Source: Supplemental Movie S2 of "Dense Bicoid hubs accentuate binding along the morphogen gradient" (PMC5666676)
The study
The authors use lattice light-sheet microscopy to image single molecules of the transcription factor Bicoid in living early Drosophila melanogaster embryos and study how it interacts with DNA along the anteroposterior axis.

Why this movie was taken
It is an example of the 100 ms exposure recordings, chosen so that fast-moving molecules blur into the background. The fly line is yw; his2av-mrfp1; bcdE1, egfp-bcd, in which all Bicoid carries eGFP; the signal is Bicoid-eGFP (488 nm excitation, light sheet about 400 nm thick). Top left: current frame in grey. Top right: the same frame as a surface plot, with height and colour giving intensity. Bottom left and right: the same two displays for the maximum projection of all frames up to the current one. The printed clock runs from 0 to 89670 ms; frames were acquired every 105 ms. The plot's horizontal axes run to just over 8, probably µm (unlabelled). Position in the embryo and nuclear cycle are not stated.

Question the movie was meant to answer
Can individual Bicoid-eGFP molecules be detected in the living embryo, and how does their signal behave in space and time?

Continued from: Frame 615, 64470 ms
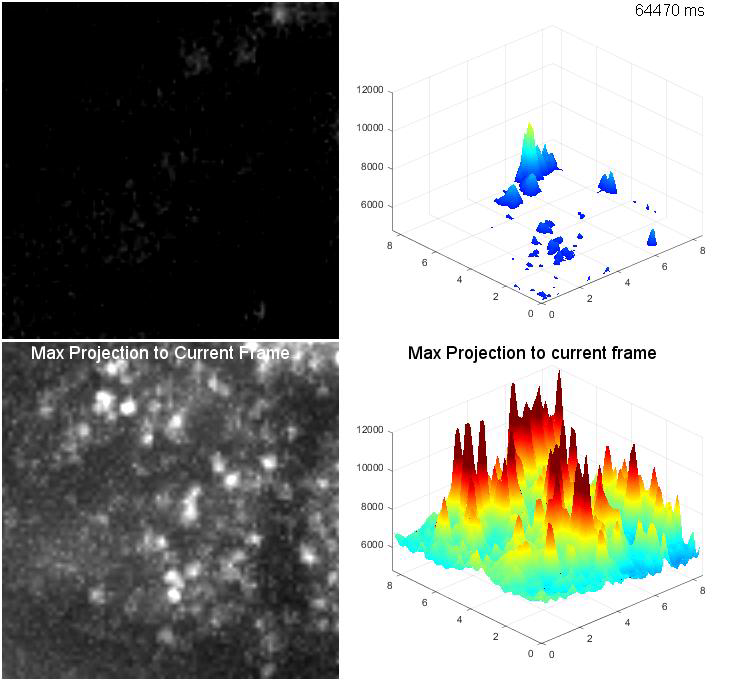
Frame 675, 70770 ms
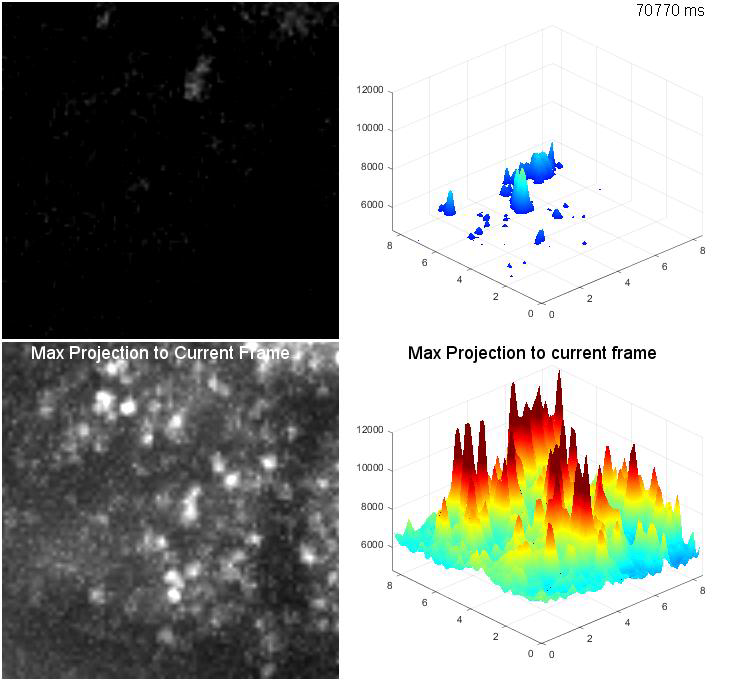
Bicoid-eGFP is again mostly mobile, or slowed without being firmly held, and the captures here are brief and somewhat sparser. At 66570 ms a two-lobed signal stands near 7,000 at the right edge, gone by 66780 ms: perhaps two neighbouring molecules or one that shifted during the exposure. At 66780 ms a compact spot appears far away at the upper left. At 68670 ms a narrow peak near 8,000 at the top edge, left of the corner, looks more like firm holding; it has gone by 69720 ms, when little stands above haze. Single-view spots at the left (69090 ms) and upper left (70140 ms) follow.

The upper-right area keeps brightening, with the corner compact at 65520 ms but broad at 67620 and 70770 ms. The current patch, about a micron long and well inside the corner, lies in the upper part of the rounded haze and fits several mobile or slowed molecules.

The projection gains only modest peaks, which fits revisits to known neighbourhoods. It cannot show that binding has declined, because it hides visits dimmer than earlier ones. The central haze is now about 15% of its starting level, so bleaching has probably reduced the molecules that can be seen at all.

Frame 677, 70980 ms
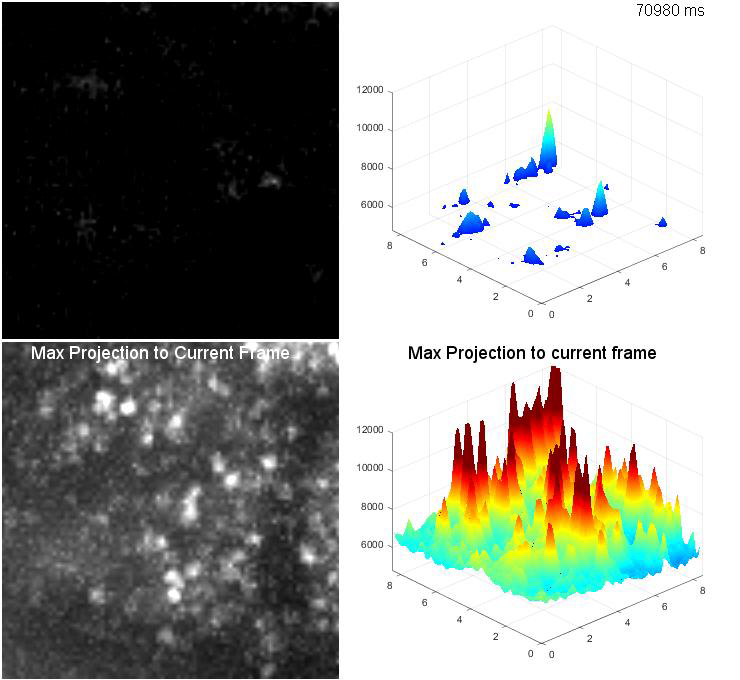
A Bicoid-eGFP molecule or small group has just been caught at the upper-right corner, where the broad signal of 70770 ms has given way to a narrow peak near 7,500. Beside the older corner peak, the projection gains a taller one that runs off the plot, so the brightest moment fell between the sampled frames, probably at 70875 ms. The signal therefore probably spanned two exposures and was already fading, or two neighbouring molecules were seen in turn, since the two maxima lie about a fifth of a micron apart. Partial release, drift out of the sheet or one of several fluorophores bleaching would all fit. This strengthens the case for real captures in the corner, though the field edge hides part of the signal and a cluster could explain its brightness.

The micron-long patch right of and above mid-field disperses within the same 210 ms, supporting mobile molecules there. Weak, loose patches now appear at the left, and a small, moderate spot borders the dark strip; apart from that spot, these look more like moving or slowed Bicoid than firm binding.

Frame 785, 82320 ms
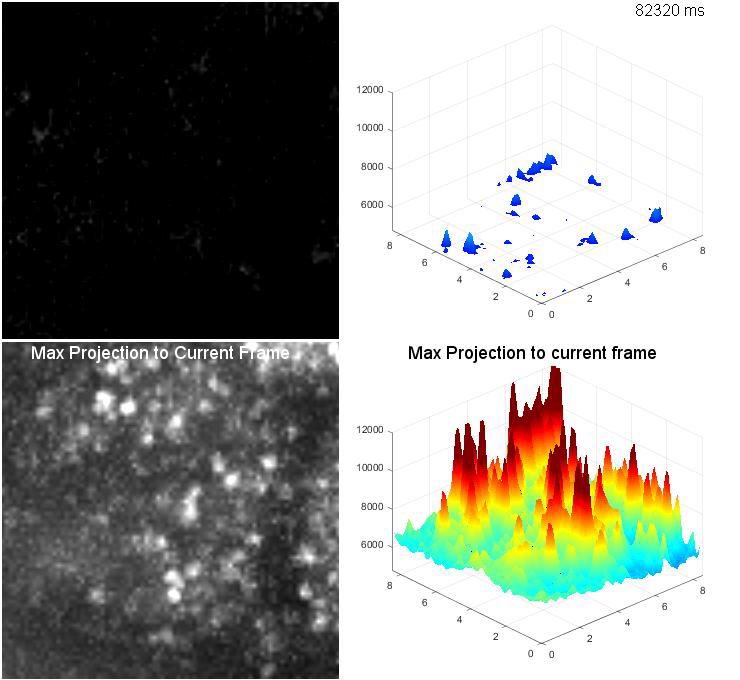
Bicoid-eGFP captures continue at about 1.2 strong spots per second, so the nearly empty view at 82320 ms is a single quiet moment. At 72870 ms two strong spots coexist near 9,000: one at the upper left, where the projection gains a clear capture, the other at the top edge left of the corner. The top-edge signal is visible from 72660 through 73290 ms, weakening and drifting by about half a micron, and is gone by 73500 ms. That slow fade fits a slowed molecule or a small group losing members better than one firmly fixed molecule, and the field edge hides part of it.

Beyond the dark strip, near the lower right edge, comes the clearest revisit so far. A strong spot at 76020 ms is absent at 76230 and 76440 ms, returns within about 0.1 µm at 76650 ms and is gone by 76860 ms. A second molecule binding the same locus would fit; one molecule blinking or briefly leaving the sheet would look the same. Another capture nearby follows at 79800 ms. The strip itself stays dark.

Two spots stand in the upper part of the field at 81900 ms, only 420 ms before the quiet view. Chance spacing explains that gap. The haze around it is now about 14% of its starting level, probably from bleaching.

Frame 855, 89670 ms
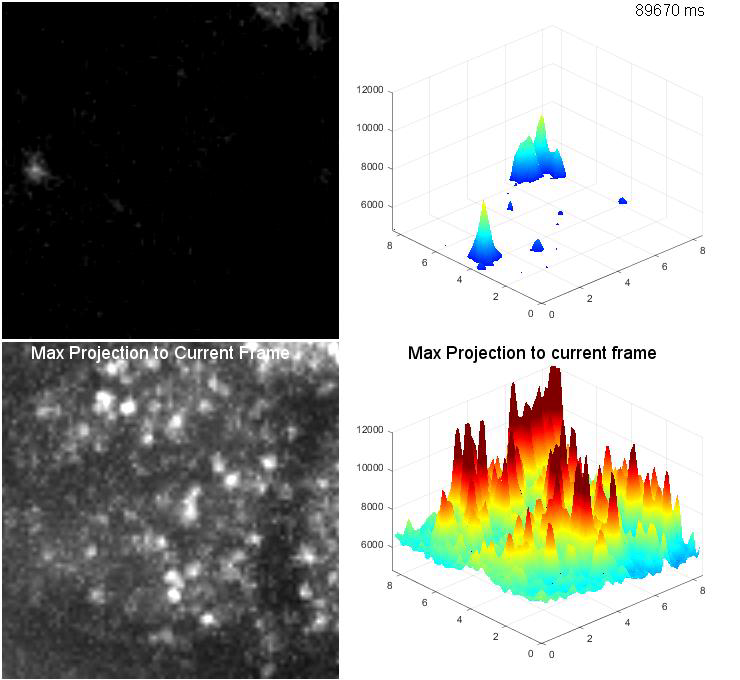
Bicoid-eGFP captures carry on to the end of the recording although little mobile signal is left to see. A strong spot appears in the lower left at 83160 ms and another at the upper left at 84210 ms. Below mid-field, a loose patch at 84840 ms is followed 210 ms later by one of the strongest captures, about 0.8 µm away, with a weaker spot a micron beside it; both are gone by 85260 ms. A slowed molecule may have been caught there, or the events are unrelated.

At the left, a compact spot shows only at 86310 ms. A different site there, about a micron away, lights up at 89670 ms near 8,000 where nothing showed 210 ms earlier, so this looks like sudden capture or entry into the sheet, not a gradual build-up. The upper-right corner brightens again at 88410 ms and splits into several lobes by 89670 ms, more like several molecules than one.

The central haze ends at roughly a tenth of its starting level, while the corner has lost much less. Bleaching of the mobile pool is the likeliest cause in the centre. Across 90 s, discrete Bicoid detections stand out, most lasting under half a second, with a few neighbourhoods revisited. These frames alone cannot prove single-molecule identity or chromatin binding.

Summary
Bicoid, a maternal transcription factor, must find enhancer sites by moving and binding. With 100 ms exposures, a held molecule gives a compact spot while a mobile one smears into haze. At 0 ms most Bicoid-eGFP looked mobile, in broad, weak patches. From 210 ms, compact spots appeared and vanished, mostly within a few hundred milliseconds. The longest clear holds lasted only about half a second (4200 to 4620 ms, 22050 ms and 50610 to 51030 ms), with perhaps 0.6 s in the lower left from 41580 ms. Some signals looked intermediate, such as the bent streak at 10290 ms. After the first ten seconds, captures continued at about one strong spot per second, scattered over the field, while the central haze fell steadily to roughly a tenth of its starting level. The haze outlined a rounded area 6 to 7 µm across, probably one nucleus, bordered by a dark strip. Brief chromatin binding by a mostly mobile, progressively bleached pool is the likeliest reading, but sheet exit, blinking and small clusters could contribute.

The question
The movie answers this partly. It clearly shows discrete, compact Bicoid-eGFP signals above haze in the living embryo, for example at 3150, 53130 and 89670 ms. In time, most are brief: about nine in ten detections appear in only one of the views taken 210 ms apart, and the spot at 53130 ms is gone by 53340 ms. Spots often switch on and off within one such step, as single molecules would, but exit from the sheet would look the same. Elsewhere, corrected tracking gives Bicoid's specific binding an average residence of about 2 s, and about half the molecules are immobile at any time (PMC6307861); the shorter visits here would fit weak or nonspecific binding plus losses from the thin sheet. In space, detections are scattered through the rounded area and beyond the dark strip, with a few sites revisited. Single-molecule identity is plausible but not shown, and without the histone signal chromatin binding and a binding lifetime are not established.

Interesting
1. Some detections return to earlier places, most closely near the lower right edge at 76020 and 76650 ms, within about 0.1 µm. Within the rounded area, strong spots more than a second apart lie within half a micron of each other 54 times, against about 42 to 46 expected if positions are blurred at random. That excess is weak, so confidence in favoured sites is low. Other work finds Bicoid binding enriched in hubs of Zelda, which helps open chromatin (PMC6307861). Test recurrence in many nuclei, then in a DNA-binding mutant and in embryos lacking Zelda.

2. The strip on the right stays dark, with no strong spot in it, while areas of equal size on either side have 9 and 11 detections. Cytoplasm between two nuclei is the best guess, making the right edge and upper-right corner parts of neighbouring nuclei. I am confident of the strip and moderately so of its cause. Image His2Av-mRFP or a nuclear-envelope marker simultaneously.

3. The central haze fades about tenfold above the display floor, which exaggerates the fall, while strong captures do not become rarer after the first ten seconds. Nuclei in a companion recording from the same study also fade continuously, which favours bleaching, with unbleached molecules still arriving to bind. The corner fades much less, which a simple shared bleaching rate does not explain; it may contain other bright material. Confidence is high for the fading and moderate for its cause. Vary laser dose and frame interval while tracking nuclear-cycle stage.

